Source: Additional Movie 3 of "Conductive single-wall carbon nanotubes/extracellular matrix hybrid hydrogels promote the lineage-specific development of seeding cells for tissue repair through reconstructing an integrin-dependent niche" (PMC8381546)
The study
The authors mix single-wall carbon nanotubes into a hydrogel made from decellularized rat heart matrix, and test how the hybrid gel, compared with matrix gel alone, affects cardiac cells and brown adipose-derived stromal cells (BADSCs) from young rats, in culture and in infarcted rat hearts.

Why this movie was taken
It belongs to the part where BADSCs are used to build engineered cardiac tissue. From the text it appears to be the control 3D tissue: BADSCs suspended in pure matrix hydrogel without nanotubes, gelled in a well and cultured. The caption does not name the condition, so this is not certain. The view is a single greyscale microscope field with no evident fluorescent marker or label. The exact imaging mode, culture day, frame interval and scale are not given.

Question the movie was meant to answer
Seen under the microscope, does the tissue show any spontaneous movement, and if so, where in the field and with what timing?

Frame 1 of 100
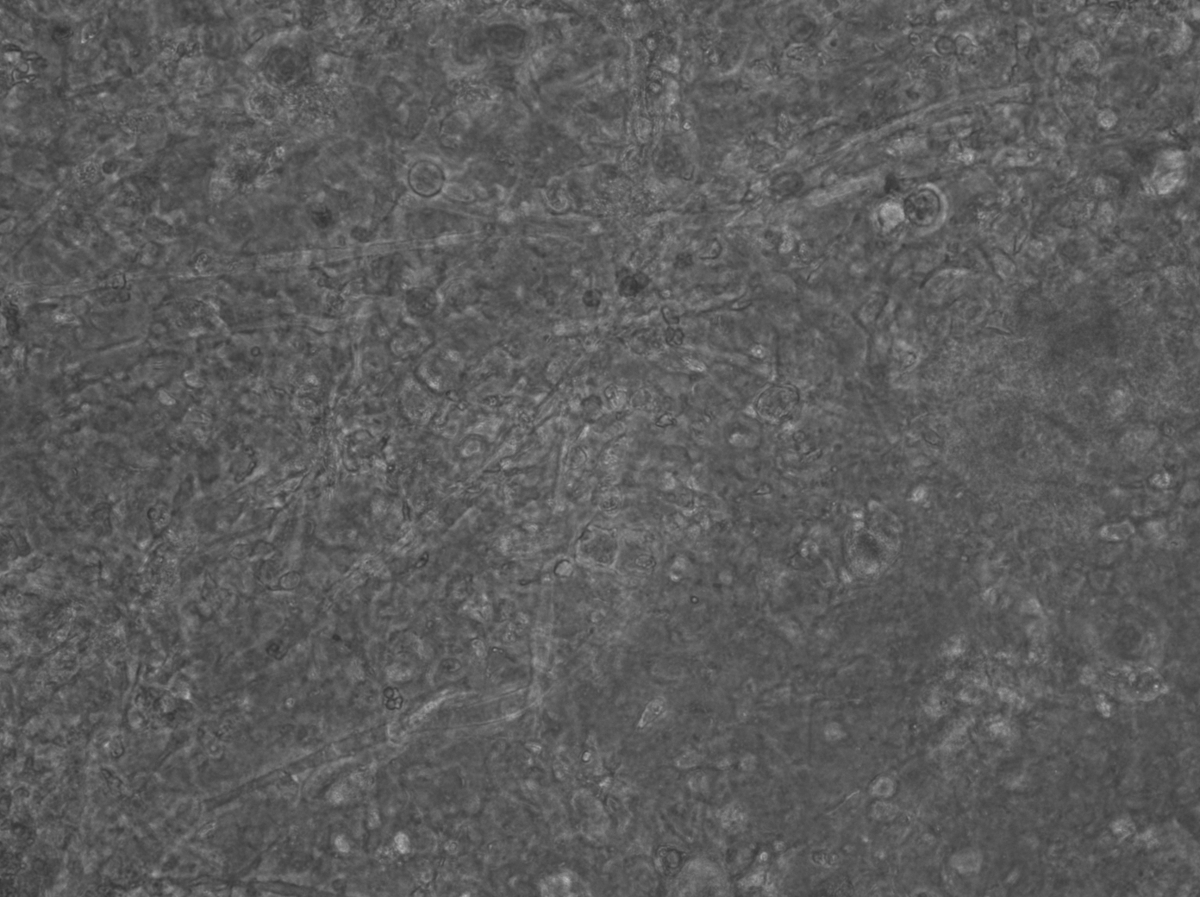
This is probably a young engineered cardiac tissue: brown adipose-derived stromal cells cultured inside a gel of decellularized rat heart matrix, most likely without nanotubes. In other cultures, some of these cells differentiate into cardiomyocyte-like cells that beat on their own. Their membrane drifts to threshold, calcium enters and releases more calcium from the sarcoplasmic reticulum, and sarcomeres shorten, then relax as calcium is pumped away. Gap junctions, including connexin 43, carry the excitation to neighbours, while cell adhesions and matrix transmit the pull. A few isolated pacing cells would therefore twitch locally, perhaps at unrelated rhythms, whereas a well-coupled network would shorten together. The movie tests which of these happens, if either.

The cells here are crowded and heterogeneous. Long, thin cells or bundles cross the tissue, some running roughly parallel, and in the close-up two elongated strands meet at a junction, a shape that could pass force along its length. Rounded cells lie among them, and may be undifferentiated, fat-storing or dying. Blurred outlines show that cells occupy several depths. Without a label, neither sarcomeres nor cell identity can be confirmed, and a single frame cannot tell whether the tissue is at rest or mid-contraction.

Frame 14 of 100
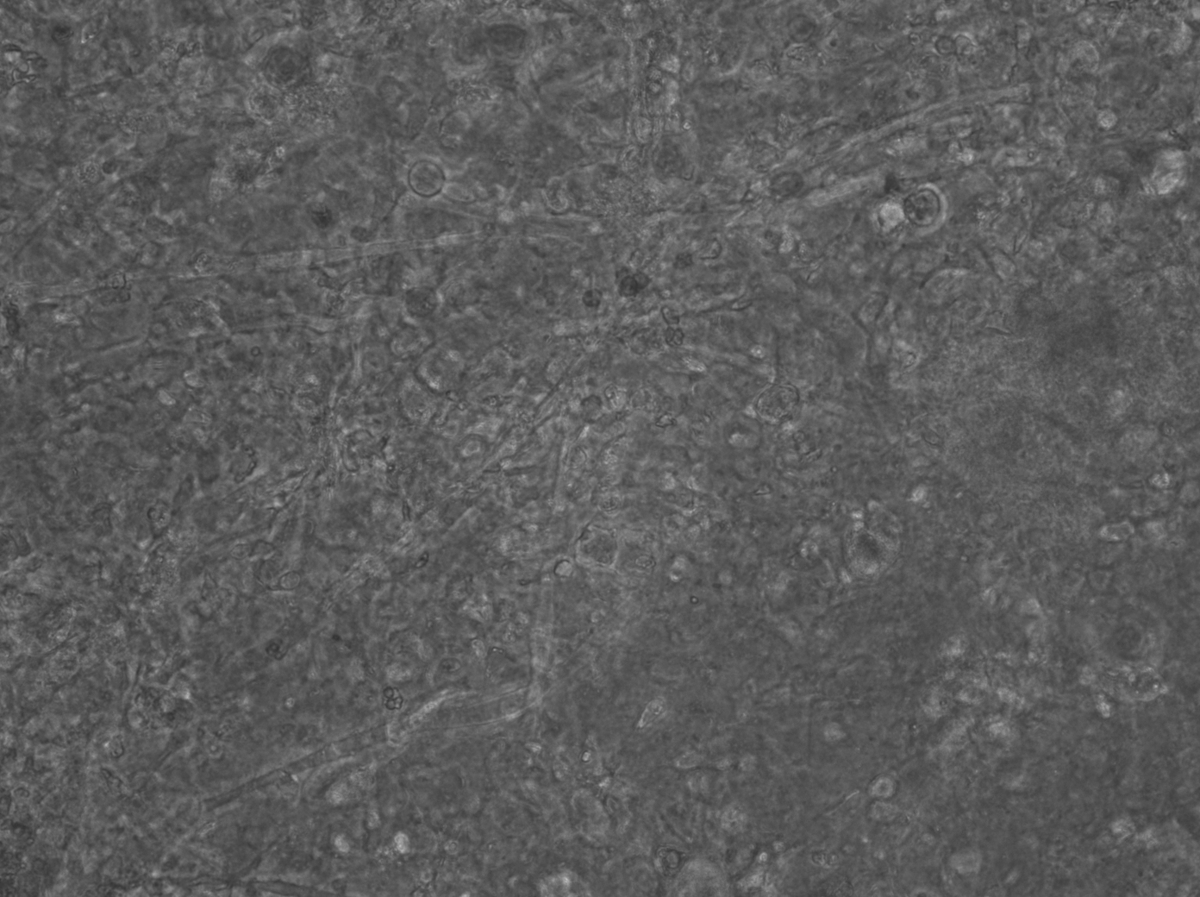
The tissue contracts once in this stretch, as a shared pull on a common point. Two long strands lie on opposite sides of a central zone: one beside a pair of rounded cells, the other running in from the far side. From about frame 3 to frame 6 both are drawn toward that zone, and the strand junction is pulled toward it too, along the strand that leads there. At frame 7 all three spring back, and the tissue stays relaxed through frame 14. The movement is tiny: the two far sides approach by about a quarter of one percent of the field's width. Opposite sides move in opposite directions, so this is a tissue deforming and not the whole field shifting.

The likeliest cause is cardiomyocyte-like cells near the central zone or along the strands, shortening together. One cycle cannot give a rhythm, and a contractile patch out of focus could also pull this tissue. Separately, a faint granular cell in the sparse gel slowly changes shape without recoil.

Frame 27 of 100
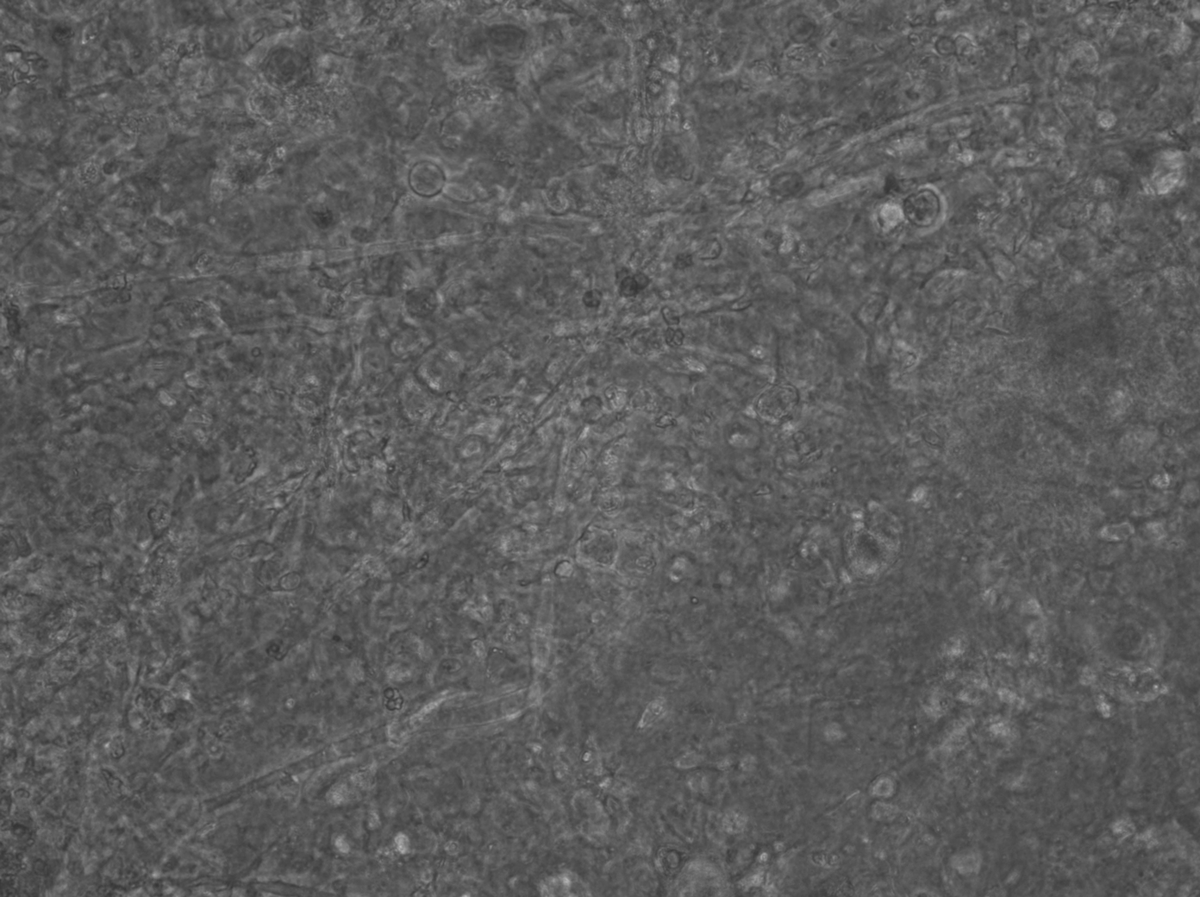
The tissue beats a second time and begins a third. The inward pull rises from frame 15, peaks at frame 17 and is almost gone at frame 18. It repeats the earlier pattern: the strand beside the rounded pair and the strand opposite it are drawn toward each other, and the junction is tugged toward the same central zone. After a rest, the strands start moving inward again at frame 26, and by frame 27 they have covered nearly a third of the distance reached at the last peak.

A repeat in the same places, in the same directions and to nearly the same extent argues for spontaneous beating over a chance disturbance. The three strands move together within a frame, so the tissue behaves as one mechanical unit. In other adipose-derived cultures, beating cells contract in synchrony and carry connexin 43 between them [PMC7810870]. Here shared excitation is probable, but one contracting patch could also drag its passive neighbours through the matrix.

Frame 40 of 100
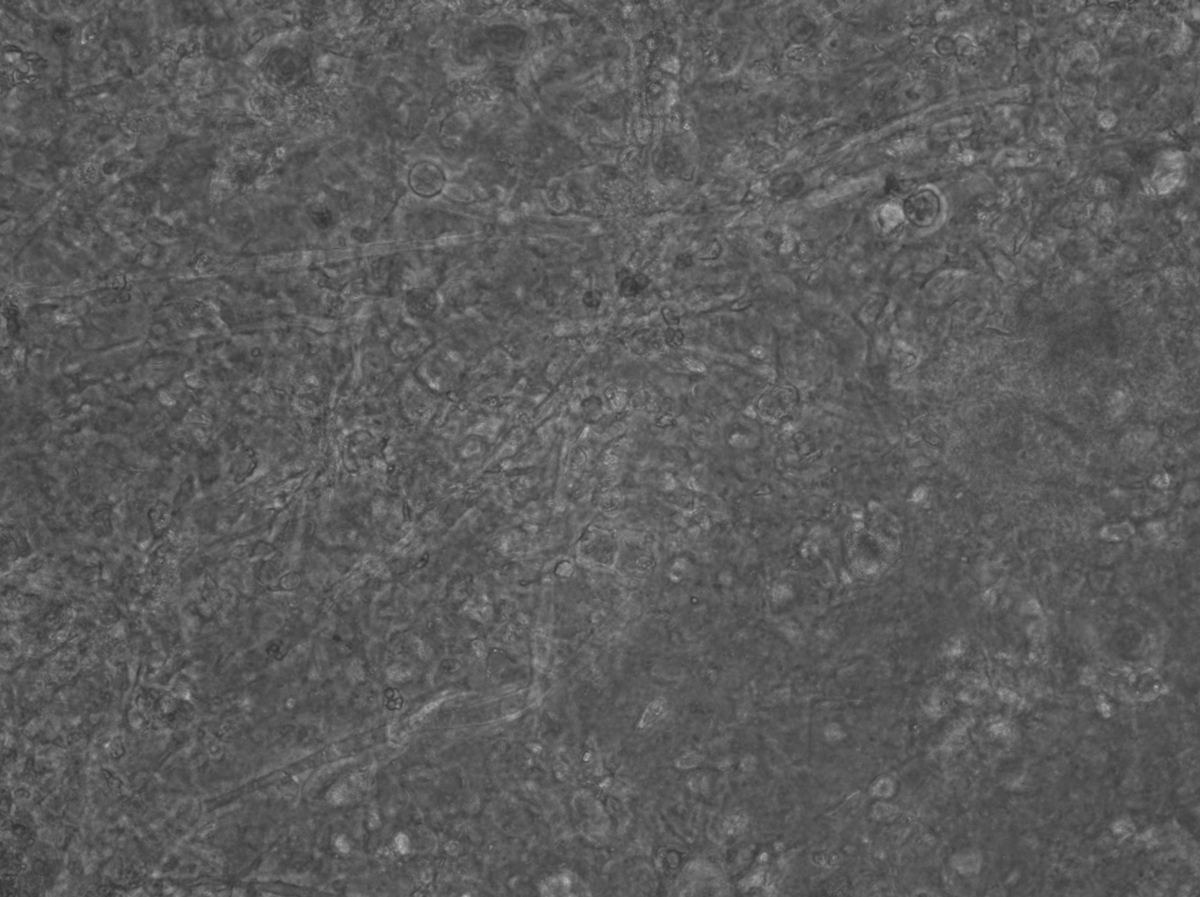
The tissue completes its third contraction: the inward pull already under way at frame 27 peaks at frame 30, falls at frame 31 and is over by frame 32. The strands then rest until frame 40. The peaks at frames 6, 17 and 30 are 11 and 13 frames apart, so a repeating but not perfectly regular rhythm is emerging.

The junction is a useful force sensor. With each beat it shifts along the strand leading to the central zone, while the gel and cells farther from that axis hardly move. That strand therefore carries tension, either as contracting muscle or as a passive cable. The pull builds over several frames and lets go within two, the reverse of ordinary cardiac muscle, which shortens faster than it relaxes. If the frames are widely spaced, sampling a faster beat could distort or even reverse its apparent shape, so neither a true rate nor a true contraction speed can be read from it.

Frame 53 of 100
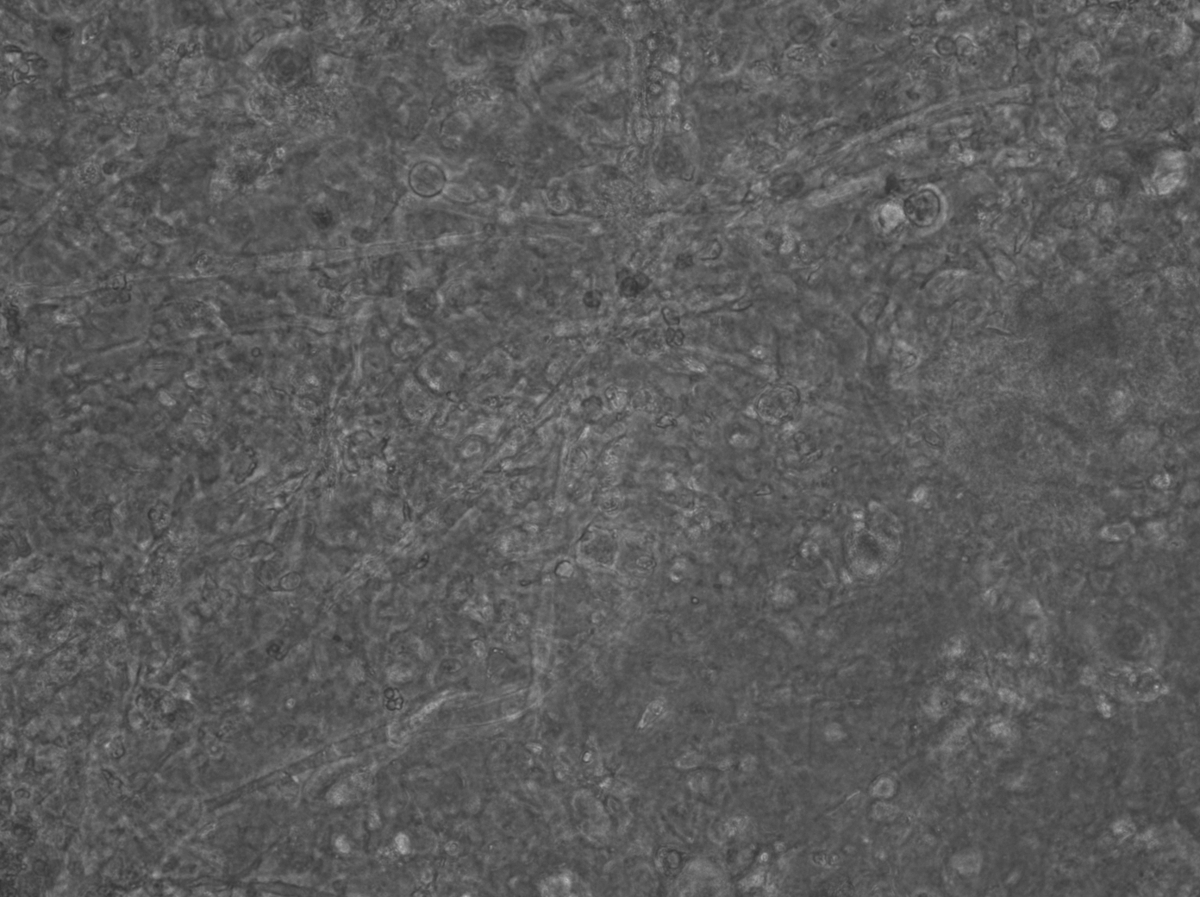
The tissue beats a fourth time just after frame 40: the strands are drawn inward by frame 42, peak at frame 43, are mostly released at frame 44 and rest from frame 45 to frame 53. The rounded cells beside the long strand ride along with it and keep their spacing from it, as expected for cells attached to the same gel. They are carried by the pull and need not be contracting.

A slower process runs alongside the beat. In the sparse gel, the granules of the faint cell have drawn into a compact mass since the first frames, and a granular cell nearer the edge is also rearranging, while a larger rounded neighbour keeps its form. These changes build up gradually and do not recoil, so they look like cell reshaping, crawling or internal transport and not twitches. In other gels stromal cells usually do this over minutes; if that holds here, the frames may be far apart compared with a heartbeat.

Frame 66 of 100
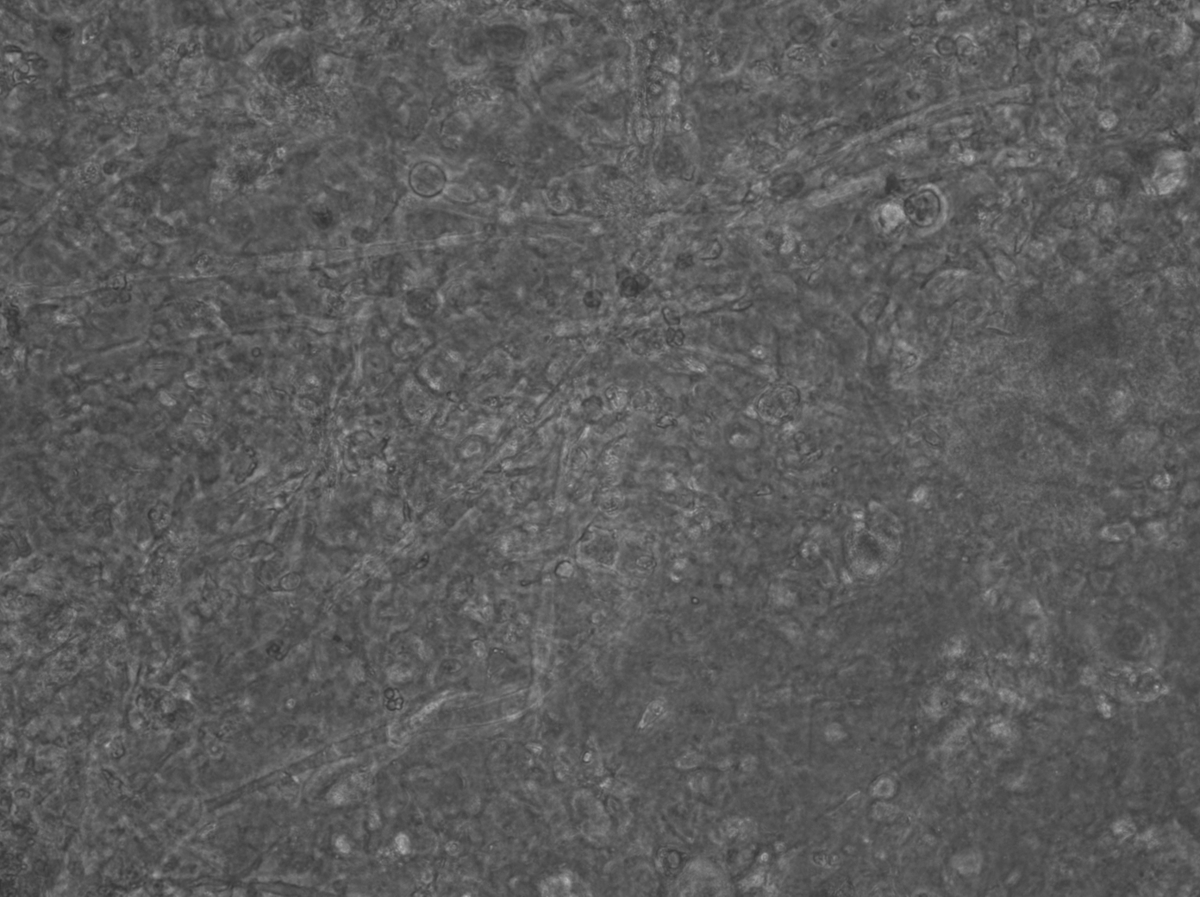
The tissue beats a fifth time, more slowly than before: the strands begin to creep inward at frame 54, peak at frame 59 and let go over frames 60 to 62, then rest through frame 66. This peak comes 16 frames after the last, so the interval has lengthened from 11 to 13 frames. Uneven pacing by immature cells could do this, as could uneven sampling of a faster beat.

The crowded region above the strand junction moves much less than the strands on either side. It lies close to the line where the inward pulls meet, so its near stillness probably reflects balanced forces and does not show that its cells are slack. The contracting cells may even lie near there, since tissue on both sides is drawn toward that line. Displacement shows where the pull ends up, not which cells generate it, and without a calcium or sarcomere label the source stays open.

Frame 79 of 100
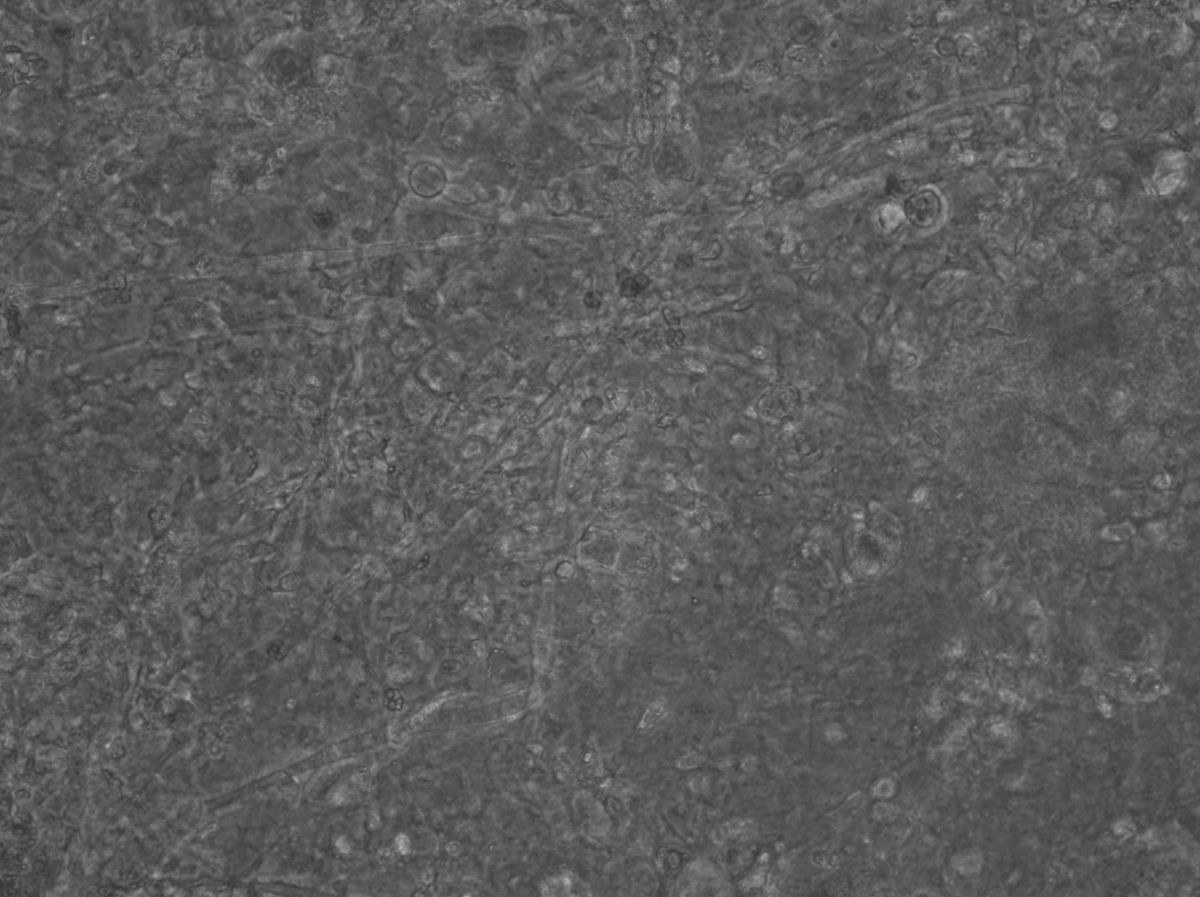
The tissue beats a sixth time: the inward pull rises from about frame 70, stands at its peak at frames 72 and 73, and is gone at frame 74, followed by rest through frame 79. The opposed strands and the junction again move together and in their usual directions, while the sparse gel shows little of it, so the pull is either carried mainly along the strands or fades within the looser matrix.

Their agreement within a single frame, beat after beat, favours one shared excitation or one shared source of force over several independent pacing cells. In younger adipose-derived cultures, calcium transients run independently from cell to cell, which the authors attribute to connections not yet formed [PMC5290532]; the tissue here is past that uncoordinated behaviour, at least mechanically. Connexin 43 coupling is a probable reason, but strands pulling on one another through the gel would also move in step.

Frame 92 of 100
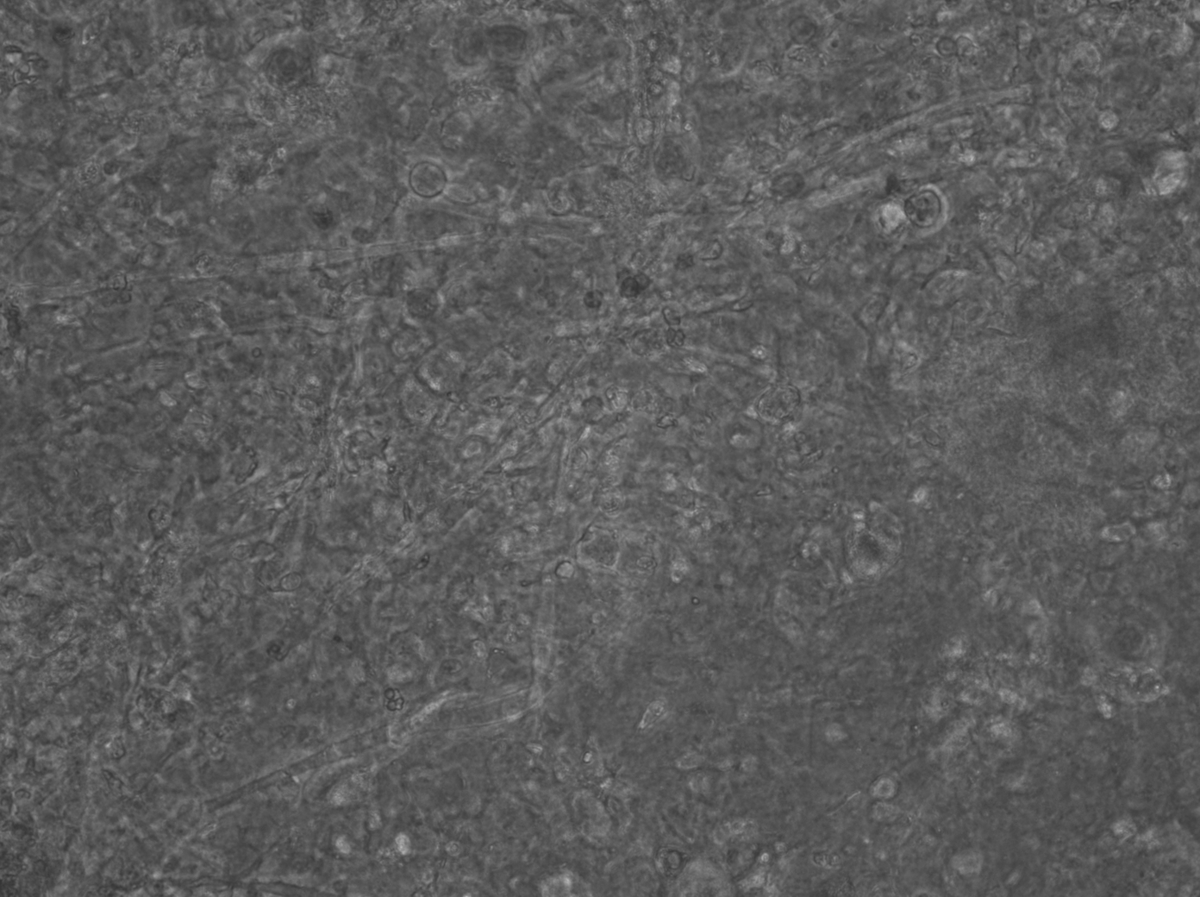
The tissue beats a seventh time: the strands creep inward from about frame 82, accelerate to a peak at frames 88 and 89, and release completely by frame 90. The long, shallow approach and abrupt release resemble the earlier beats but are more drawn out, and the peak comes about 16 frames after the last. Seven contractions with the same geometry make chance disturbance very unlikely. If this is the nanotube-free control, heart matrix alone supports coordinated beating in this field, although one field cannot show what nanotubes would add.

The faint cell in the sparse gel continues to change: its compact granular mass loosens and extends on one side. The outlines of neighbouring cells stay sharp and unchanged, so focus or image quality does not explain it. The change is gradual and does not follow the beat, which suggests a cell reshaping or crawling on its own account. It could also be a rounded cell shifting slowly in depth.

